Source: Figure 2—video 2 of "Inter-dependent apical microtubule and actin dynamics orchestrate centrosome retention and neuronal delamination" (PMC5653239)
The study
The authors use live-tissue and super-resolution imaging of chick embryo spinal cord (and some fixed mouse tissue) to study microtubules, actin and adherens junctions at the apical end of neuroepithelial cells, and how newborn neurons detach from the neuroepithelium.

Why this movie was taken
It is part of the basic description of microtubule behaviour in the apical end-foot, with no drug treatment. Chick neural tube was electroporated so that scattered cells express F-tractin-mKate2 (red, actin, including the actin cable) and EB3-GFP (green, growing tips of polymerising microtubules, seen as 'comets'). The living explant is viewed en face, looking at the apical surface, by wide-field microscopy. Frames are maximum intensity projections of deconvolved stacks, one every 2.6 s; the printed clock runs from 0.0 to 52.0 s. Left panel: apparently both channels merged; right panel: the same field, apparently green only (panels are unlabelled). No scale bar in the frames.

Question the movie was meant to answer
Where do growing microtubule tips move within the apical end-foot, and how do their paths relate, if at all, to the actin cable?

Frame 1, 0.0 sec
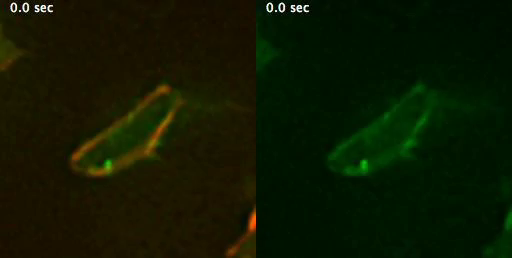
A neuroepithelial cell of the chick spinal cord spans the wall of the neural tube and ends at the lumen in a small apical end-foot, seen here face-on. Adherens junctions join each end-foot to its neighbours, and an actin cable runs around the inside of that junctional belt, able to bear and generate tension. In these cells the centrosome sits at the apical surface, usually at the base of a primary cilium, and nucleates microtubules whose EB3 comets extend from it [PMC7252506]. EB3 binds only transiently near growing plus ends, so a moving EB3 comet marks polymerisation rather than the whole microtubule. The movie asks whether those tips explore the end-foot freely or follow the actin cable.

At the start this end-foot is intact and elongated, its F-tractin-marked cable forming a nearly continuous rim, fainter at one narrow end. Its neighbours are there but mostly unlabelled. EB3 is concentrated in one bright spot just inside the rim near the opposite end. It could be a cluster of growing tips or a centrosome, and a single frame cannot decide; in a companion recording with the centrosome labelled, that organelle sits near the middle of the end-foot, which makes a place against the rim less expected. Weaker EB3 signal lies along the cable, with small brighter patches, and diffusely across the interior. The rim signal could be growing tips, cortical EB3 or some bleed-through; movement will distinguish them.

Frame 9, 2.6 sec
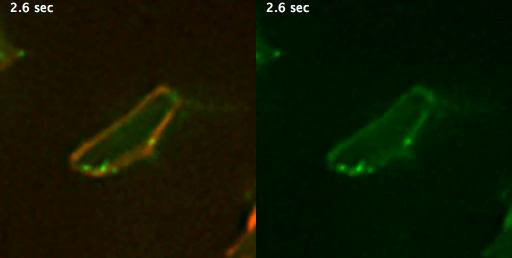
Microtubules appear to be polymerising at several places around the edge of the end-foot, since discrete EB3 puncta now lie beside or on the actin cable where the signal was smoother. Most flank the bright spot, on both sides of it. That spot has itself shifted from just inside the rim onto it, by about a twentieth of the end-foot's length, so it may be a growing tip or a cluster of them rather than a fixed centrosome. A separate punctum has sharpened at the bend in the cable's long side, and EB3 now bridges the narrow end where F-tractin was faint. The interior stays diffuse, without clear comets.

The F-tractin-marked rim is almost unchanged, so bleed-through cannot account for these puncta. EB3 turns over within seconds at a growing tip, so such rapid rearrangement is expected. With so short a record, though, few puncta can be linked to a path: some may have travelled here, others newly appeared or risen into view from below. A neighbouring end-foot has also gained a punctum at its corner.

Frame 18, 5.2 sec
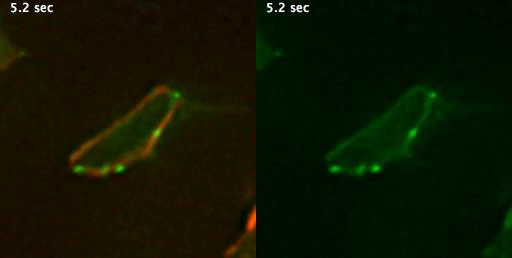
Growing microtubule tips can now be followed, and they travel along the actin cable rather than across the end-foot. The EB3 comet near the bend in the long side has advanced along the F-tractin-marked rim toward the narrow end. The two puncta flanking the bright spot have moved apart along the rim, one toward the nearby corner and the other toward the bend, where it has brightened. The spot itself has hardly moved over this interval and has dimmed.

Outward movement on both sides could mean that microtubules start at the spot. It would equally fit tips that reached the rim from farther inside and were deflected either way along it, with the dimming spot itself a tip that is slowing. The comet beyond the bend is also heading away from the spot, but its origin was not seen.

EB3 has also condensed into a punctum at the narrow end, where F-tractin is weak. It appeared without a traceable approach and then barely moved, so it may be a slowed tip or one rising from below. The cable itself is essentially unchanged, so the comets are moving relative to it, but guidance by actin and simple confinement by the cell edge remain indistinguishable.

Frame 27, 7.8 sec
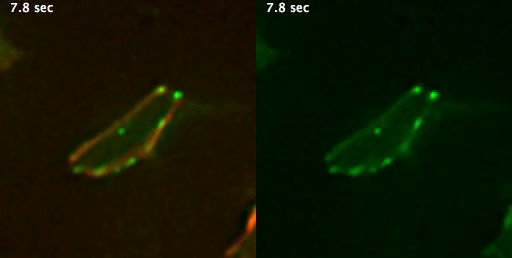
Microtubules keep growing along the actin cable, and more tips now occupy the rim. The EB3 comet that left the spot's flank has advanced toward the bend, while the one beyond the bend continues steadily toward the narrow end. Both follow the F-tractin-marked edge in the same direction, and a fainter punctum now lies behind the first, probably another growing tip.

The bright spot has resumed moving, edging along the rim toward the nearby corner at roughly half the pace of the comets, against a stationary cable. That fits a slow tip or overlapping comets better than a fixed centrosome. The corner punctum has dimmed nearly in place, as expected if growth there is ending.

At the narrow end, the existing punctum has intensified and a second has appeared across from it on the cable. One punctum now also lies inside the rim, not far from the middle of the end-foot and nearer the side opposite the bend. It may be a tip crossing the end-foot, one growing out from a site near the middle, or one growing up from deeper in the cell, which projection would flatten into view. Rim-following growth therefore predominates but may not be exclusive.

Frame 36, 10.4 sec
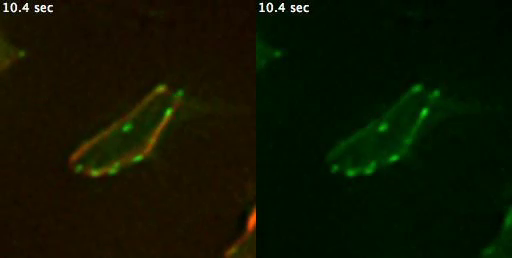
Microtubules are growing along the actin cable while at least one tip advances through the interior of the end-foot. The EB3 comet beyond the bend has moved steadily along the F-tractin-marked rim and now nears the narrow end. The one behind it follows the same edge more slowly and is just reaching the bend.

The interior punctum has moved a shorter distance toward the narrow end while brightening and elongating, which supports a growing tip. Its path runs roughly parallel to the nearby rim, so growth does not strictly require contact with the cable, though projection hides its depth.

At the far end, the corner punctum had vanished by 9.1 s, and one is present again at 10.4 s, probably a new tip. The persistent spot has crept further toward that corner against a stationary cable, so a slow tip or a mobile centrosome now fits better than a fixed one. EB3 at the narrow end's outer punctum has dimmed almost in place, consistent with growth slowing or stopping there.

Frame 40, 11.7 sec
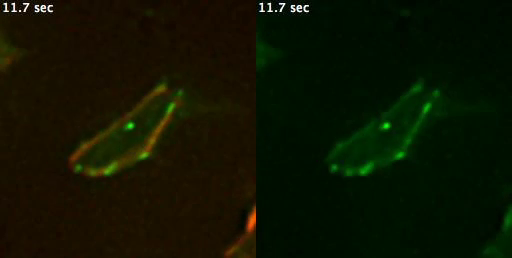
Microtubules are growing along the same side of the actin cable in both directions. Two EB3 comets continue toward the narrow end: the one at the bend covers slightly more ground over this step than the one ahead, so its earlier lag was not a fixed difference. A third growing tip is heading the opposite way. The EB3 patch between the bend and the old bright spot, which lay behind the comets as a faint punctum, has moved toward the broad end, brightening and lengthening along the rim.

The interior punctum has brightened strongly and advanced toward the narrow end by about the same step as before, somewhat shorter than the rim comets' steps. It is thus a steadily growing tip, either inherently slower or partly tilted along the viewing axis, whose advance projection would understate.

At the broad end, the bright spot first seen at the start has dimmed and keeps edging toward the corner, as expected of a slow growing tip whose EB3 cap is shrinking. EB3 has also faded at both narrow-end puncta, consistent with growth slowing or ending there, although tips leaving focus would look similar.

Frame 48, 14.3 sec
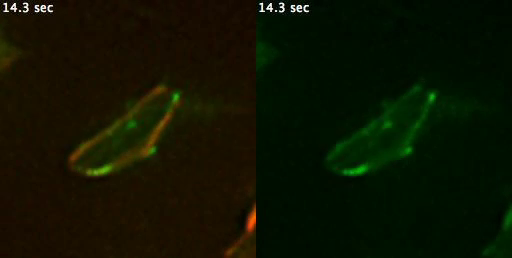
Microtubules keep growing in both directions along the actin cable. On the long side, the leading EB3 comet has continued along the F-tractin-marked rim to the narrow end, where it can no longer be told apart from the weak punctum there. It has now outpaced the comet behind it, so growth rates fluctuate. That second comet dimmed, then brightened at the bend, slightly outside the cable; it may be pushing into the corner before turning.

At the broad end, the tip moving the opposite way has kept advancing toward the corner and has caught up with the slower punctum ahead, forming a curved streak that hugs the cable. This probably represents several overlapping tips, while the corner punctum has disappeared.

The interior punctum held its pace until 13.0 s, then stopped advancing as it lost much of its EB3 and spread, consistent with growth ending or the tip leaving the focal range. The tips still visible are mostly at the rim.

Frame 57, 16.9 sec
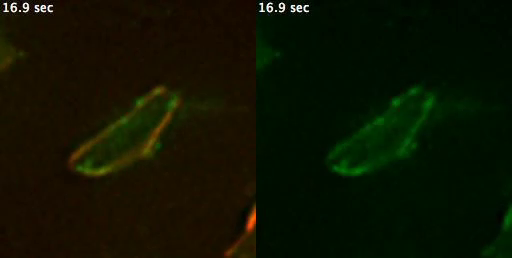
Growth along the actin cable has shifted to the long side opposite the bend, which had been quiet. By 16.9 s, distinct EB3 puncta dot its F-tractin-marked rim, and another lies at its narrow-end tip. They probably mark new or newly visible growing tips. The interior punctum spreads further at 15.6 s and is then gone. It could have reached this rim, but the gap is too large to link it to any one punctum.

At the broad end, the EB3 streak has extended around the cable into the corner, with a short branch pointing inward, so one tip may be leaving the rim there.

The comet at the bend did not stay on the cable as I suggested. It crept outward past the rim at the bend and weakened, leaving a faint punctum just outside F-tractin and some EB3 on the cable itself. The outer part may lie below the apical rim, where these end-feet send out lateral protrusions containing growing microtubules [PMC8995095], or in a neighbour. EB3 at the narrow end also dimmed nearly in place, consistent with growth stopping or the tip leaving focus.

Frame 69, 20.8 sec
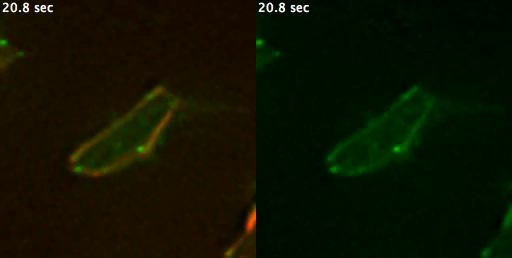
Microtubule tips are now growing both ways along the bend's side of the end-foot. At 18.2 s an EB3 comet appears on the F-tractin-marked rim just beyond the bend, on its narrow-end side. It then appears to round the bend along the cable and by 20.8 s has moved slightly inside it, heading toward the broad end, opposite to most earlier comets there. A tip can thus follow the cable through a bend and then part from it. Growth from one site at the broad end cannot easily explain all the tips; an origin nearer the middle, with tips deflected either way at the rim, or several origins, would fit better. The separate punctum outside the cable edged toward the narrow end and faded without joining it.

On the opposite long side, one punctum advanced along the rim toward the narrow end and lengthened, confirming a growing tip, while the puncta already at that end dimmed nearly in place.

At the broad end, the streak gave way by 18.2 s to a very bright punctum, which then faded while creeping into the corner. Tips may briefly converge and stop there. My suggestion that its inward branch was leaving the rim gains no support, because no comet followed it inside.

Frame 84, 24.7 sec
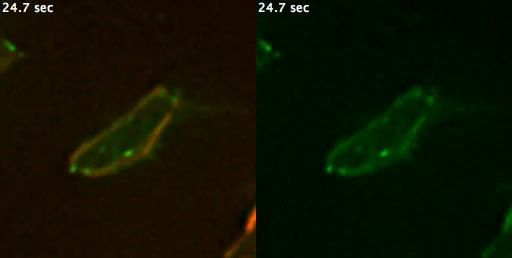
One microtubule is growing steadily toward the broad end, just inside the actin cable. The EB3 comet from the bend has advanced in similar steps in each successive image, now with a small gap between it and the F-tractin-marked rim. It runs roughly parallel to the cable without hugging it, so continuous contact seems unnecessary, although projection hides its depth. This sustained track strengthens the case for growth in both directions along this side.

At the broad end, the corner punctum was gone by 22.1 s. By 23.4 s two puncta sat on the rim there; one has since crept toward the corner while the other barely moved. Growth into this corner thus appears to be repeatedly renewed, though tips returning to focus would look similar.

At the narrow end, puncta appeared near the bend-side corner and then dimmed almost in place, while the opposite rim's comet faded. Faint interior spots came and went without a reliable track. In a neighbouring end-foot, a comet moved toward its corner, so edge-associated growth is not unique to this cell.

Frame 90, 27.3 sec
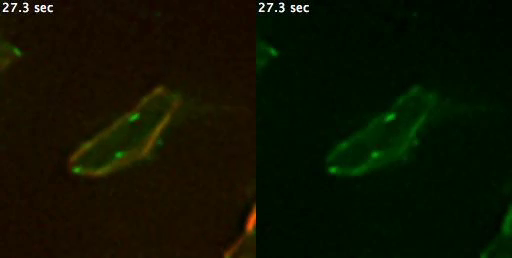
Microtubules are now growing in opposite directions along the two long sides of the end-foot. On the bend's side, the EB3 comet keeps advancing toward the broad end, in uneven steps, and as the F-tractin-marked cable curves away the gap has widened slightly. This tip seems to hold its own course rather than bend with the rim, which argues against tight, continuous guidance by the cable there, although projection hides its depth.

On the opposite side, a bright comet appeared just inside the cable by 26.0 s, near an earlier faint spot. It then lengthened and edged along the rim toward the narrow end, so it is probably a newly growing or newly focused tip.

At the broad end, the two puncta joined into a curved streak that became one bright corner punctum, supporting convergence of tips there. EB3 faded at the narrow end's bend-side corner. The neighbour's comet also reached its corner, so growing ends arrive at a corner in that cell too.

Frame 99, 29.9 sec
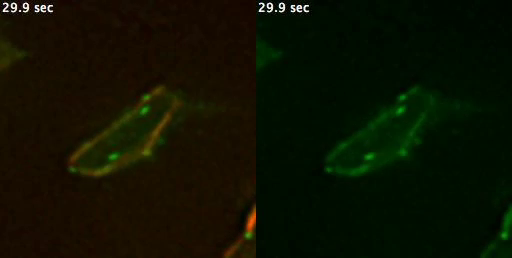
Two microtubules keep growing in opposite directions along the end-foot's long sides, at clearly different rates. The EB3 comet on the side opposite the bend advances in two steps toward the narrow end, covering about twice the distance of the one heading for the broad end. Where the F-tractin-marked cable veers outward, the faster tip carries on almost straight, leaving a gap inside the rim. As on the bend's side, this suggests that a stiff microtubule can run alongside the cable without following its every turn, although projection could hide a difference in depth.

By 29.9 s, a separate EB3 punctum has appeared on the rim just ahead of that comet and another at the bend, probably new or newly focused tips.

At the broad-end corner, EB3 dims with little further movement. The neighbour's comet edges into its own corner and then fades. Both fit growth slowing or stopping at corners, though tips leaving focus would look alike.

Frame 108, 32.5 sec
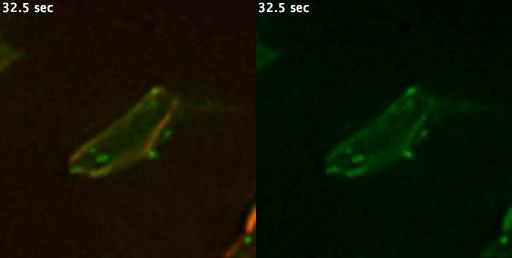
A microtubule tip is growing along the actin cable itself toward the narrow end. The EB3 punctum that appeared on the rim at 29.9 s advances in two steps along F-tractin, confirming a growing tip. The comet just inside it moves the same way, then fades by 32.5 s before reaching the cable, so growth may end without contact, unless the tip left focus.

The opposing comet continues toward the broad end through the interior, still clear of the rim, and a fainter punctum appears beside its path. At the corner ahead, a second punctum forms just behind the existing one, and by 32.5 s they look like a short streak, renewing EB3 there after its dimming.

Outside the cable, a faint punctum brightens and travels toward the narrow end, while the bend punctum edges outward. These tips probably lie below the apical rim or in a faintly labelled neighbour; projection cannot separate the two.

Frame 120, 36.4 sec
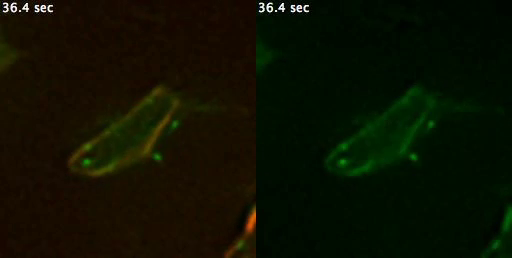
Microtubule growth ends at the narrow end while one long-lived tip nears the broad end. The EB3 comet tracked from the bend is still advancing through the interior, compact and bright. Since 20.8 s, over some 16 s, it has covered nearly half of the end-foot's length while clear of the F-tractin-marked cable, the clearest evidence here that sustained growth does not need continuous contact. The punctum beside it brightened and crept to the opposite rim, so it is probably a slower tip.

The rim comet stretched into the narrow-end corner, then faded there by 35.1 s; the broad-end corner punctum also faded. Both fit growth stopping at corners, though loss of focus remains possible. A weak comet just inside the rim moved briefly toward the narrow end and vanished by 36.4 s.

Outside the cable, one tip keeps running parallel to it toward the narrow end, while the bend punctum moved farther outward, into the faint spur that projects from the bend, and then slowed. Both probably lie below the apical rim or in a neighbour. The second could be growing into a sub-apical lateral protrusion, since in these end-feet EB3 comets run from base to tip of such protrusions [PMC8995095].

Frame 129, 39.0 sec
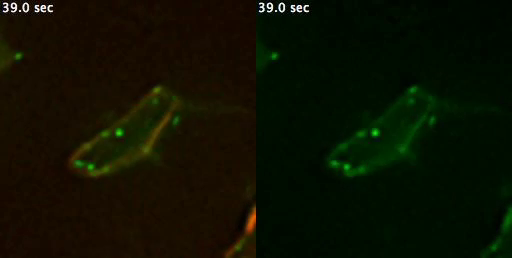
Microtubule growth at the broad end now appears to involve more than one tip, while EB3 reappears at several sites elsewhere in the end-foot. The long-tracked comet widens into a short streak by 37.7 s and then resolves into two puncta. The leading one has reached the corner, probably as the original tip, and the other lies closer to the bend-side rim, either a second tip that had overlapped it or a newly focused one. The punctum on the opposite rim fades almost in place.

Farther inside, a new EB3 punctum appears at 37.7 s and brightens strongly without moving sideways. It lies near the middle of the end-foot, almost exactly where the earlier interior tip first appeared 30 s before, so microtubules may repeatedly start from, or rise into view at, one place there. That would suit a central centrosome, but nothing here marks one; a focus shift could also contribute. By 39.0 s another punctum lies beside it on the rim.

EB3 appears briefly at one narrow-end corner, then at the other. Outside the cable, the bend punctum vanishes, while the parallel comet pauses before creeping forward. A neighbouring end-foot also gains a corner punctum, again linking growing ends with corners.

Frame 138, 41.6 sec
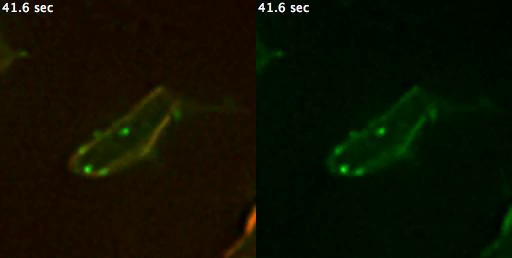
Microtubules are growing along the actin cable toward the broad end, this time on the side opposite the bend. An EB3 punctum on the F-tractin-marked rim there brightens and then edges toward that end. A second one behind it moves the same way before fading slightly outside the cable, where it may lie below the apical rim. Earlier tips on this side ran the other way, so growth now appears bidirectional along both long sides. That does not exclude a single origin: a centrosome near the middle would send tips to every part of the rim, to be deflected either way along it.

The bright interior punctum, which I noted as not moving sideways, shifts in two similar small steps toward the narrow end, as the earlier interior tip did from the same place. It is therefore probably a growing tip, slow or tilted in depth, rather than a fixed nucleation site.

At the broad end, the leading tip creeps to the rim, dims and is lost, while the one behind brightens and nears the rim. The narrow-end puncta vanish. Outside the cable, the parallel comet nears the narrow-end corner and draws closer to the cable. The neighbour's punctum moves outward into a fine taper, so its growth did not stop on reaching the corner.

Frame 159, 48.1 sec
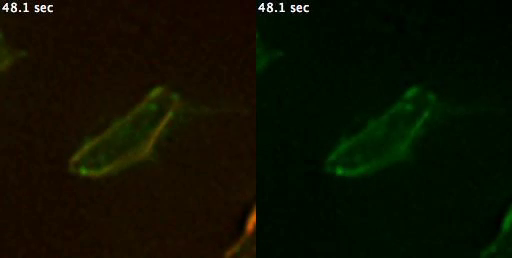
Microtubules from both long sides are growing toward the same broad-end corner, but only one keeps to the actin cable. On the side opposite the bend, the EB3 comet follows the F-tractin-marked rim to 42.9 s. Where the rim curves around the broad end, the tip leaves it and cuts across just inside, merging by 45.5 s with the bright punctum already there. On the bend's side, another comet slides along the cable toward that corner while stretching, then halts. The bright punctum itself barely creeps, then dims strongly, so tips that converge here probably slow and stop growing.

The interior punctum fades almost in place and is gone by 48.1 s. Its drift toward the narrow end did not continue, so growth there probably ended, though loss of focus remains possible.

At the narrow end, EB3 reappears at both corners, and by 48.1 s the one opposite the bend bears a streak along the rim, with another punctum just inside the cable. That inner punctum may be the tip seen on the rim farther back at 45.5 s, but the link is uncertain. EB3 has also gone from the neighbour's taper.

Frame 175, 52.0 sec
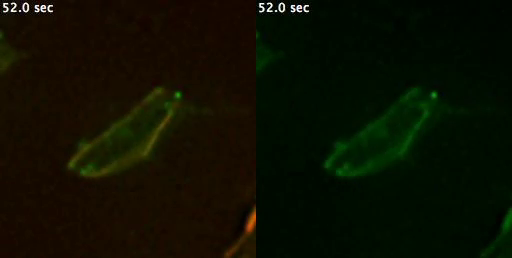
A microtubule tip now grows across the narrow end of the end-foot, from just inside the side opposite the bend to the bend-side actin cable. Its EB3 comet lengthens crosswise, advances in similar small steps and meets the F-tractin-marked rim by 52.0 s. It crosses between rims rather than following either, though projection hides its depth.

Both narrow-end corners also receive tips. EB3 opposite the bend shortens from a streak into a punctum at the corner, then fades there, as expected if growth stops. At the bend-side corner it brightens sharply by 50.7 s and stays put, perhaps a stalled tip or one growing up from below.

At the broad end, the punctum is lost by 49.4 s, but EB3 returns on the bend-side rim and just inside it, renewing the supply of tips.

Over the whole movie, the cable barely changes while tips run along it in both directions, often ending at corners. Some cross the interior, so the cable is a common route but not an obligatory one; whether actin actively guides them remains untested here.

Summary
In this chick spinal cord end-foot, microtubules grow continually while the F-tractin-marked actin cable stays nearly stationary, and EB3 marks each tip only while it polymerises. From 2.6 to 14 s, most EB3 comets ran along the cable on the bend's side toward the narrow end, while from about 9 s another on that side ran toward the broad end and a slower tip grew in the interior. From 18 to 36 s, one comet travelled the other way, rounding the bend on the cable and then crossing the interior to the broad end. Between 26 and 33 s, tips on the opposite side grew toward the narrow end; around 40 to 45 s, that side carried growth toward the broad end. Comets repeatedly reached corners, slowed and faded, and new EB3 soon reappeared there. At 48 to 52 s, one tip crossed the narrow end to the opposite cable. The bright spot I first considered as a possible centrosome moved along the rim like a slow tip, so the microtubules' origin is unresolved. F-tractin dimmed steadily throughout, by nearly half, without the rim changing shape; a neighbour dimmed alike, so this is probably bleaching. The printed clock advances 1.3 s per image, half the stated 2.6 s interval, so durations could be twice as long; paths and order are unaffected.

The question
The movie answers this partly. Growing tips often travel beside or along the actin cable, in both directions, and many end at corners: 2.6 to 13 s shows rim-following clearly, as do 29.9 to 33.8 s and 40.3 to 42.9 s. EB3 puncta were about three times denser along the rim than inside it. The cable is not the only route. The comet from 18 s left the rim and, between 20.8 and 36.4 s, covered nearly half of the end-foot's length clear of it; another cut inside the rim at 44 s, and one crossed the narrow end by 52.0 s. The comets move relative to a still cable. One well-labelled end-foot, flattened by projection and undisturbed, cannot show contact in depth or separate guidance by actin from confinement at the cell edge.

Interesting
1. Tips run both ways along both long sides. A central origin would explain this if tips reaching the rim are deflected either way: in a companion recording, comets stream outward from a steady, central, labelled centrosome. Here two interior tips first appeared at almost the same place near the middle, 30 s apart, but no fixed spot marks a centrosome. I am confident of the directions but not of the origins; non-centrosomal starts remain possible. Imaging EB3 with a centrosome marker and gamma-tubulin or CAMSAP3, then ablating the centrosome, would test this.

2. Comets recur and fade at corners, including a neighbour's. Corners, probably where several cells meet, may capture or stop plus ends, perhaps for delivery to junctions. Recurrence is fairly clear; capture is a guess, since a narrowing edge could simply trap tips. Some tips go past the rim: one grew out into a spur at the bend and the neighbour's into a taper, perhaps entering the lateral protrusions known from these end-feet, where EB3 comets run from base to tip [PMC8995095]. Tricellular-junction markers, a membrane label, and comet lifetimes compared with simulated growth in the same outline would help.

3. Some tips continue almost straight where the cable curves away (24.7 to 32.5 s, and 44.2 s). Microtubule stiffness and cell shape, rather than attachment to actin, may set many paths. In fly epidermis, tips meeting the cell border at shallow angles usually align with it while steep hits usually end growth, and microtubule alignment follows cell shape [PMC5093320]. I am moderately sure, given projection. Fast 3D imaging, measuring hit angle against outcome, with the cable acutely disrupted while cell outline is tracked, would separate guidance from geometry.

